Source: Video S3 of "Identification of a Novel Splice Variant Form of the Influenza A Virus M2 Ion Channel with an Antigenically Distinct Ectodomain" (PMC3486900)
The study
The authors study how influenza A virus can replicate without its usual M2 protein, using mutant viruses, cultured cells and mice. Part of the work concerns M42, an M2-related protein predicted from another mRNA of the same genome segment, with a different N-terminal ectodomain but otherwise the same sequence as M2.

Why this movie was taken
To follow M42 inside living cells and compare it with M2. Human lung A549 cells were transfected, not infected, with two plasmids together: M42 fused to mCherry (red) and M2 fused to GFP (green). This file shows only the red channel, so brightness reports where M42-mCherry is; M2-GFP is present but not displayed. Single panel, confocal microscope (Leica SPE); the matching still figure uses single optical slices. Unfixed cells were imaged at 37°C about 16 h after transfection. There are 45 frames; the frame interval is not stated and no clock is printed. Scale bar 25 µm.

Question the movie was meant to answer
Where is M42-mCherry in living cells, and does its distribution change over time?

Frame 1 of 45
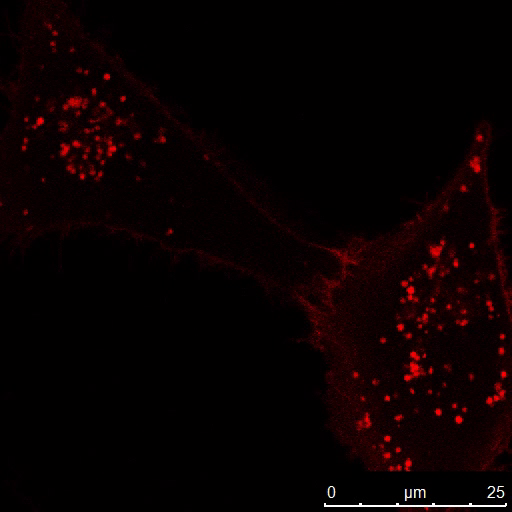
These two A549 lung cells are making M42-mCherry, and they already hold it in two membrane pools: many bright intracellular puncta and a much fainter plasma membrane layer. M2 normally assembles as a tetrameric proton channel. From other work, it is inserted into the ER, passes through the Golgi and reaches the cell surface [PMC5165196]; during infection, it helps acidify the virion interior at entry and supports budding. M42 shares M2's transmembrane and cytoplasmic regions but has a different ectodomain, so the movie asks whether that change alters its trafficking, here with M2-GFP co-expressed and no infection.

In one cell most puncta gather in a field about 12–15 µm across, densest in a core of about 8 µm, while in its neighbour they spread over 20 µm or more and reach into a tapered protrusion. Many are 0.5–1 µm across, which suggests endosomes, lysosomes or Golgi-derived carriers; without a compartment marker, their identity stays open. Because mCherry resists acid quenching [PMC3931630], lysosomal accumulation could brighten them. M42 also outlines the cell edges, fine surface projections and the contact between the cells, so at least some has probably completed the route to the surface. One frame cannot show which way the puncta travel, or whether they move.

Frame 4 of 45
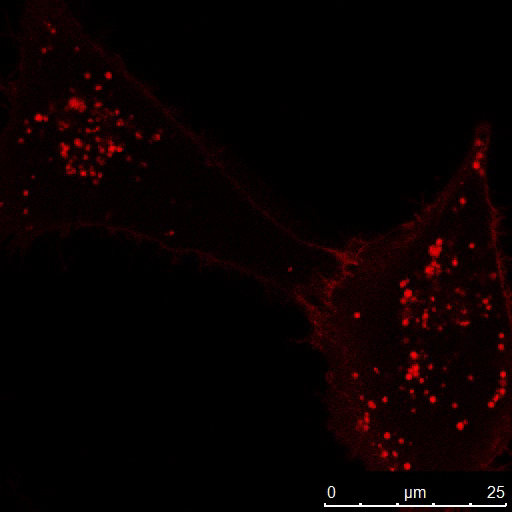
M42 in these A549 cells sits partly on mobile carriers, which answers the question left open at the start. Many puncta shift between frames, but the larger clusters keep their places. In the cell with the tapered protrusion, an isolated punctum shifts little at first, then appears about 4 µm closer to the neighbouring cell, if it is the same one. In the protrusion, a bright clump resolves into several puncta.

Pauses broken by long jumps suggest motor transport along microtubules, which in other cells moves endosomes, lysosomes and secretory carriers in both directions. This makes immobile aggregates unlikely for the moving pool. The steady clusters are more likely packed vesicles than the Golgi: in the companion recording of M2-GFP from these same cells, a compact M2-rich mass with the shape and position of a Golgi lies beside them in this cell, and M42 is weak there.

In the neighbour's extension, a faint punctum present near the contact from the start brightens and moves about 2 µm away from the contact, so it is heading into its cell rather than arriving at the junction. The surface layer and contact barely change, so no net shift of M42 between pools is visible; individual fusion events could be missed.

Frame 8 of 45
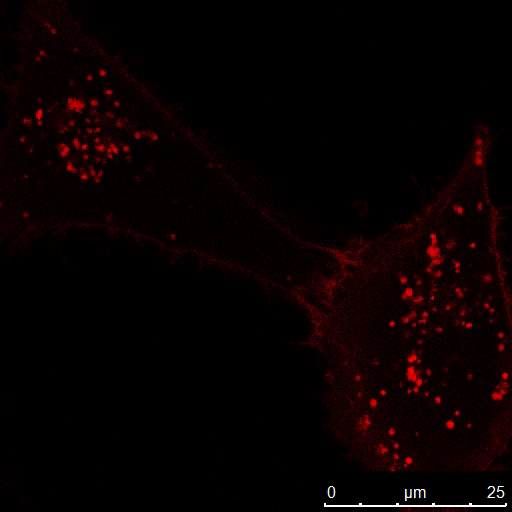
Motors are probably carrying M42 in both directions. The isolated punctum that earlier seemed to move toward the neighbouring cell now heads back to the cell's main puncta field: it hardly moves at first, covers about 3 µm in one frame and 2 µm in the next, then stops near the field's edge. In other cells, late endosomes and lysosomes switch between outward kinesin and inward dynein runs in this way [PMC9452499]. A reversal argues against one-way secretory delivery for this carrier, though it does not identify the compartment.

The punctum in the neighbour's extension, if it is the same one, also reverses: it moves about 2 µm farther from the contact, returns 2–3 µm toward it over the next two frames, then backs off about 1 µm and dims. Its changing brightness suggests that it also moves in and out of the optical slice.

Along the far margin of the cell with the tapered protrusion, a curved row of separate puncta draws together into a compact clump. They may have docked or fused, but this resolution cannot tell which. The larger clusters hold their places while their component puncta rearrange, which fits packed vesicles better than a continuous Golgi ribbon. M42 at the surface and contact shows no clear change, so traffic continues without visible net redistribution.

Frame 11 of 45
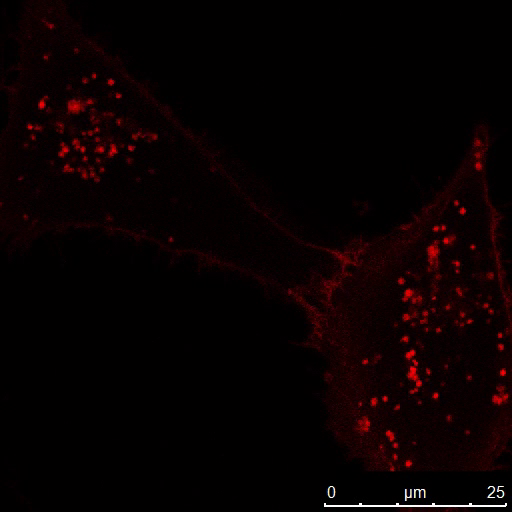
M42 carriers keep meeting and separating inside both cells, so clustering here looks like reversible docking rather than steady aggregation. In the cell with the tapered protrusion, the compact clump that formed at the far margin stays together but now shows separate lobes, which favours docking over complete fusion. The lower central cluster opens into a chain of puncta, while several small puncta become distinct just beyond the upper cluster, on its protrusion side.

Motor transport remains intermittent: one punctum on the contact-facing side of this cell barely moves, then appears about 2 µm away in the last frame. A large punctum deeper in the cell dims over successive frames while others stay bright, so it is probably leaving the slice rather than losing its M42.

In the neighbour's extension, a faint punctum shifts roughly 2 µm to the membrane beside the contact. It may be approaching the surface, but no fusion is visible, and the surface M42 layer remains essentially unchanged.

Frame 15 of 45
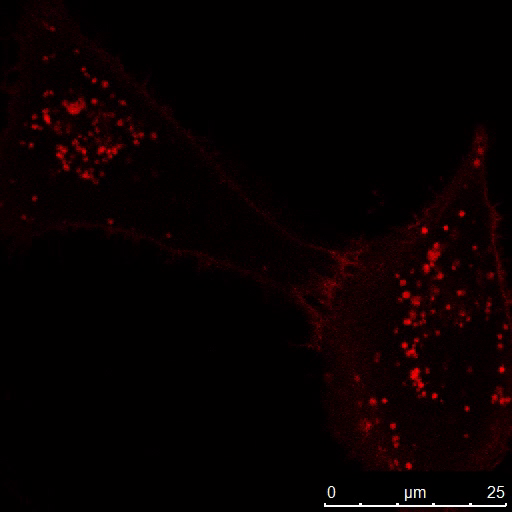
M42 carriers are still switching direction, and one reversal weakens my earlier suggestion that the faint punctum beside the contact was approaching the surface. That punctum, if the same one, withdraws about 2 µm into the neighbour's extension, pauses for two frames, then moves about 2 µm farther toward that cell's body. This inward travel fits dynein-driven endosomal transport better than delivery of new M42 to the membrane, although a failed docking attempt is possible.

In the cell with the tapered protrusion, the punctum on the contact-facing side that had jumped about 2 µm comes straight back in one frame to the spot it left, then stays there. A brief excursion and exact return suggest a tether at that site, or a short run out and back on one track, rather than net delivery. Its upper cluster loosens: one punctum moves toward the nearby cell edge and stops short, and a lower lobe later separates. That again favours docked vesicles over permanent aggregates. M42 at the surface and contact shows no clear gain, so this traffic still produces no visible net redistribution.

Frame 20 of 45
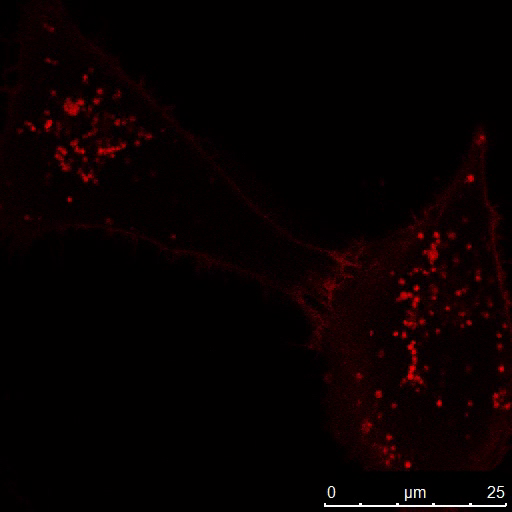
M42 carriers are lining up as well as clumping, which suggests that they share tracks. In the cell with the tapered protrusion, the lower central cluster and the small group above it draw together into a single file about 6 µm long, clearest in the last two frames. It borders a rounded, M42-poor area that is probably the nucleus, where perinuclear microtubules could hold the vesicles in a row. A tubule pinched into beads is possible, but the separate puncta seen earlier favour aligned vesicles.

In the protrusion, one punctum withdraws about 2 µm toward the cell body while another appears nearer the tip, consistent with opposing motors working in the same narrow process. In the neighbour, an isolated punctum travels about 5 µm inward from the periphery, speeding up and then slowing, so transport is not always stop-and-go. The punctum that left the contact region also keeps going inward, by about 5 µm with one pause and perhaps 4 µm more if a faint spot near the cell body is the same carrier; this strengthens the case for dynein-driven transport over delivery to the junction.

A punctum appears briefly at the extension's upper edge and fades; fusion, uptake or passage through the slice could explain it. Surface M42 shows no clear gain.

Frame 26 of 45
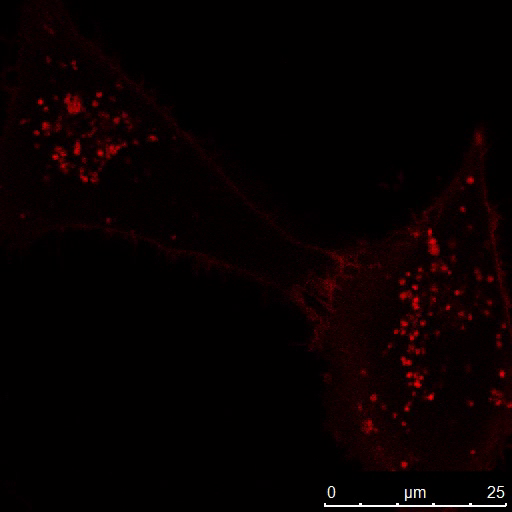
M42 carriers that had shared a track come apart again, so the single file was a temporary alignment. In the cell with the tapered protrusion, the row holds for a frame, then breaks into short groups and finally a looser band of distinct puncta beside the probable nucleus. This strengthens the case for separate vesicles over one beaded tubule, although a tubule could have divided.

The group near this cell's lower margin also disperses. Puncta then appear about 5 µm nearer the central band and form a short trail leading to it, consistent with dynein-driven inward transport along a common route, although individual identities are uncertain. Meanwhile, the upper cluster draws into a compact, elongated clump, so gathering and dispersal happen at once in the same cytoplasm.

In the neighbour, the isolated punctum below the main cluster first moves about 1 µm toward it, then turns back and drops most of its brightness while still 2–3 µm from the cluster. It therefore most likely left the slice rather than joined the cluster. The neighbour's largest clump stays in place, and M42 at the surface and contact shows no clear gain.

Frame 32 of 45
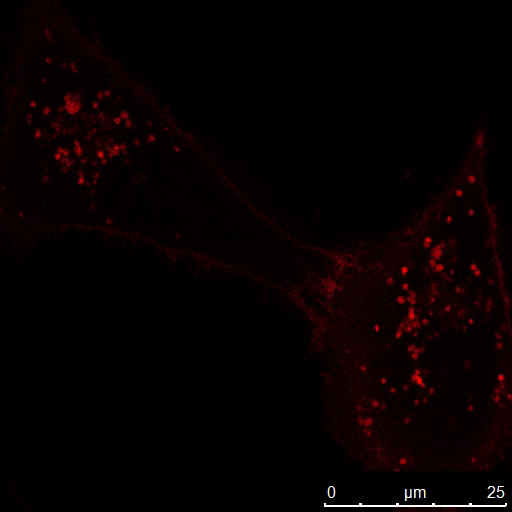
M42 carriers shuttle at the base of the tapered protrusion, with a small net gain there, while the inner band gathers again. One bright punctum holds its place in the process. A second, if it is the same one throughout, advances about 2 µm toward the tip, slips back almost as far, then creeps forward about 1.5 µm. Two more stand at the base by the end, one of them newly arrived along the contact-facing side from near the upper cluster. This fits opposing motors and loose tethering in the process, although carriers may also enter from outside the slice.

Beside the probable nucleus, the loose band divides into an upper mass, a small middle group and a compact lower group. Meanwhile, the elongated upper cluster loosens into distinct lobes. Clustering therefore remains reversible, probably through local docking or crowding on shared tracks. In the last frame a punctum lies about 3 µm outside the band on the contact-facing side; one was already about 2 µm out in the frame before, so it probably left in short steps rather than one fast run.

In the neighbour, the largest clump again stays put while a few puncta sit outside the cluster. M42 at the surface and contact shows no gain, so this shuttling has not visibly enriched the membrane.

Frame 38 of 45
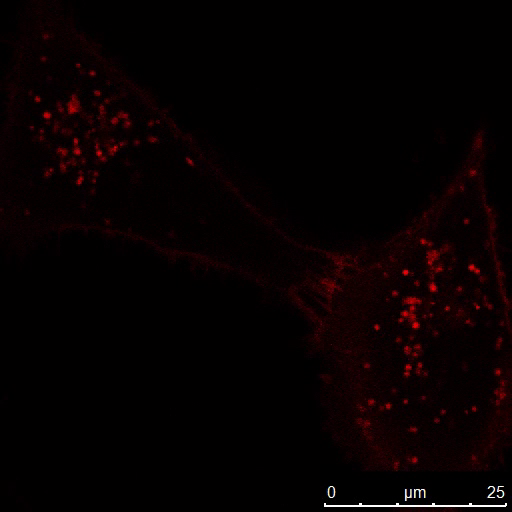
M42 carriers in the cell with the tapered protrusion form their longest file yet, then scatter, so shared tracks still organise the vesicles only briefly. The upper mass, middle group and lower group beside the probable nucleus line up into a column about 15 µm long. Within two frames the column breaks: its upper part condenses, while the lower group loosens into separate puncta. The upper cluster meanwhile extends a short chain toward the band, which fits vesicles following a second track.

A clear outward run takes place at the protrusion: one punctum travels about 4 µm along its contact-facing side in shrinking steps, as expected of kinesin, and joins two others in a row just inside the margin. Two of the three then dim and blur where they are. They may have slipped out of the slice or reached the membrane; they do not run back inward.

In the neighbour, one punctum creeps about 3 µm along the cell margin toward the contact over several frames, then slips back about 1 µm. Opposing motors or loose tethering could cause this, and it does not reach the contact. M42-bearing membrane strands at the contact stand out more clearly, and the gaps between them are slightly wider, so the junction is probably loosening a little; surface M42 shows no clear gain.

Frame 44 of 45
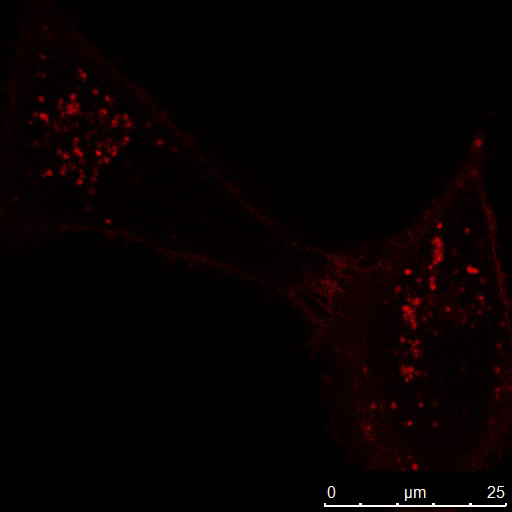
Single M42 carriers leave and join clusters that persist as groups, so each cluster is better seen as an exchanging assembly than a fixed body. In the cell with the tapered protrusion, a punctum at the edge of the upper cluster moves about 3 µm toward the protrusion, then pauses. Meanwhile, an isolated punctum on the contact-facing side travels about 4 µm inward in shrinking steps and merges into the band beside the probable nucleus, which fits dynein-driven transport ending in docking or crowding. The upper cluster draws into a compact file about 4 µm long, and the loosened lower group tightens again.

The neighbour's margin punctum slips back another 2–3 µm toward the cell body and fades, so it again delivers nothing visible to the contact. The membrane strands there persist, slightly fainter, and the gaps between them stay open and widen a little more. The same strands are sharp in the companion M2-GFP recording, so focus loss does not explain them; the cells are probably easing apart slowly and staying linked by membrane strands. M42 keeps moving locally but keeps its overall distribution: mostly vesicles, with a faint surface layer.

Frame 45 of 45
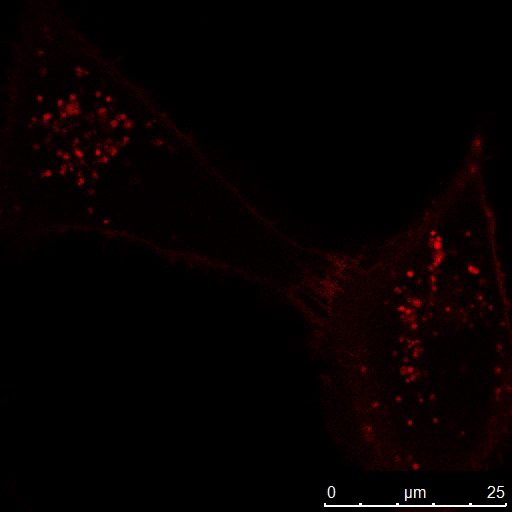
M42 carriers make only short moves in this last step, and their clusters loosen without dispersing. In the cell with the tapered protrusion, the compact file in the upper cluster opens into lobes. A punctum beyond its protrusion-side end, if the same one, drops back about 1 µm to the cluster's edge. Beside the probable nucleus, the upper and lower groups of the band resolve into separate puncta, again favouring docked vesicles over fused bodies. One punctum below the band creeps about 1 µm toward it, too little to distinguish a motor run from tethered jitter. The neighbour's cluster keeps its layout.

M42 thus ends as it began: mostly on mobile intracellular vesicles, with a faint layer at the surface and contact. The reversals and reversible clustering fit late endosomes or lysosomes, but Golgi-derived carriers remain possible without a marker. Steady exchange between pools could go unseen. This channel alone cannot show whether M2 shares these vesicles, but the companion recording of the same cells can: nearly all bright M42 puncta also carry M2-GFP, while M2 alone also stands out in a compact, Golgi-like mass.

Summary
M42-mCherry occupies two membrane pools in these A549 cells: mobile intracellular vesicles and a fainter layer at the surface and cell contact. Both are present in frame 1, so at least some M42 has probably completed surface delivery.

Vesicles pause, run and reverse, which fits kinesin and dynein working on microtubules. One isolated punctum appears to move toward the neighbouring cell by frame 4 and return by frame 8; another leaves the contact region and runs at least 5 µm into the neighbour by frame 18; a third runs about 4 µm out along the tapered protrusion by frame 36. In the cell with that protrusion, vesicles gather into a file beside the probable nucleus by frame 20, disperse by frame 26, then form a column about 15 µm long at frame 34 that breaks by frame 38. Repeated separation favours docking or crowding over complete fusion.

M42 fluorescence falls smoothly by about a third over the movie, in vesicles and at the contact alike, as bleaching would cause; no transfer between pools is visible. The contact slowly opens gaps between membrane strands that still carry M42. Without a clock, neither elapsed time nor speed can be given.

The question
The movie answers the question largely for location and partly for change. M42-mCherry lies mostly in intracellular puncta, with less at the plasma membrane and contact (frames 1, 11, 20, 38 and 45). Its local distribution changes continually as vesicles move and clusters reorganise (compare frames 11, 20 and 34), but the two-pool pattern lasts throughout.

This channel alone cannot compare the two proteins, but the companion recordings show M2-GFP in the same cells. About 95% of bright M42 puncta also carry M2, and the two move together. M2 is relatively stronger at the surface, and it also fills a compact, Golgi-like mass where M42 is weak. The two proteins therefore share vesicles but not the same balance between compartments.

The vesicles remain unidentified: late endosomes or lysosomes fit the behaviour, but Golgi-derived carriers remain possible. Acid-resistant mCherry can be cleaved from fusion proteins in lysosomes [PMC3931630], so some vesicle signal might not be intact M42. One optical slice through two overexpressing cells cannot exclude slow or balanced exchange.

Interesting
1. Vesicles repeatedly line up beside the probable nucleus (frames 20 and 34, and more loosely 45). They may share stable perinuclear microtubules. I am fairly confident of the alignment, less so of its cause. Imaging labelled tubulin and nuclei, then applying nocodazole, would test this.

2. The neighbour's largest clump keeps its place from frame 1 to frame 45 while surrounding puncta rearrange. In the companion recording it carries M2 too and lies apart from the Golgi-like mass, so tethered vesicles are likelier than a Golgi element. Its persistence is clear; its identity is a guess. Golgi, LAMP1 and centrosome markers, with photobleaching to measure exchange, would distinguish these.

3. M42 is weak in the Golgi-like mass where M2 is strong. M42's different ectodomain might speed its exit or send it to endosomes, but a difference in tag behaviour or in the time since synthesis could look the same. The contrast is clear in both cells' companion frames; the cause is a guess. A Golgi marker, swapped tags, and a synchronised-release assay for each protein would test it.

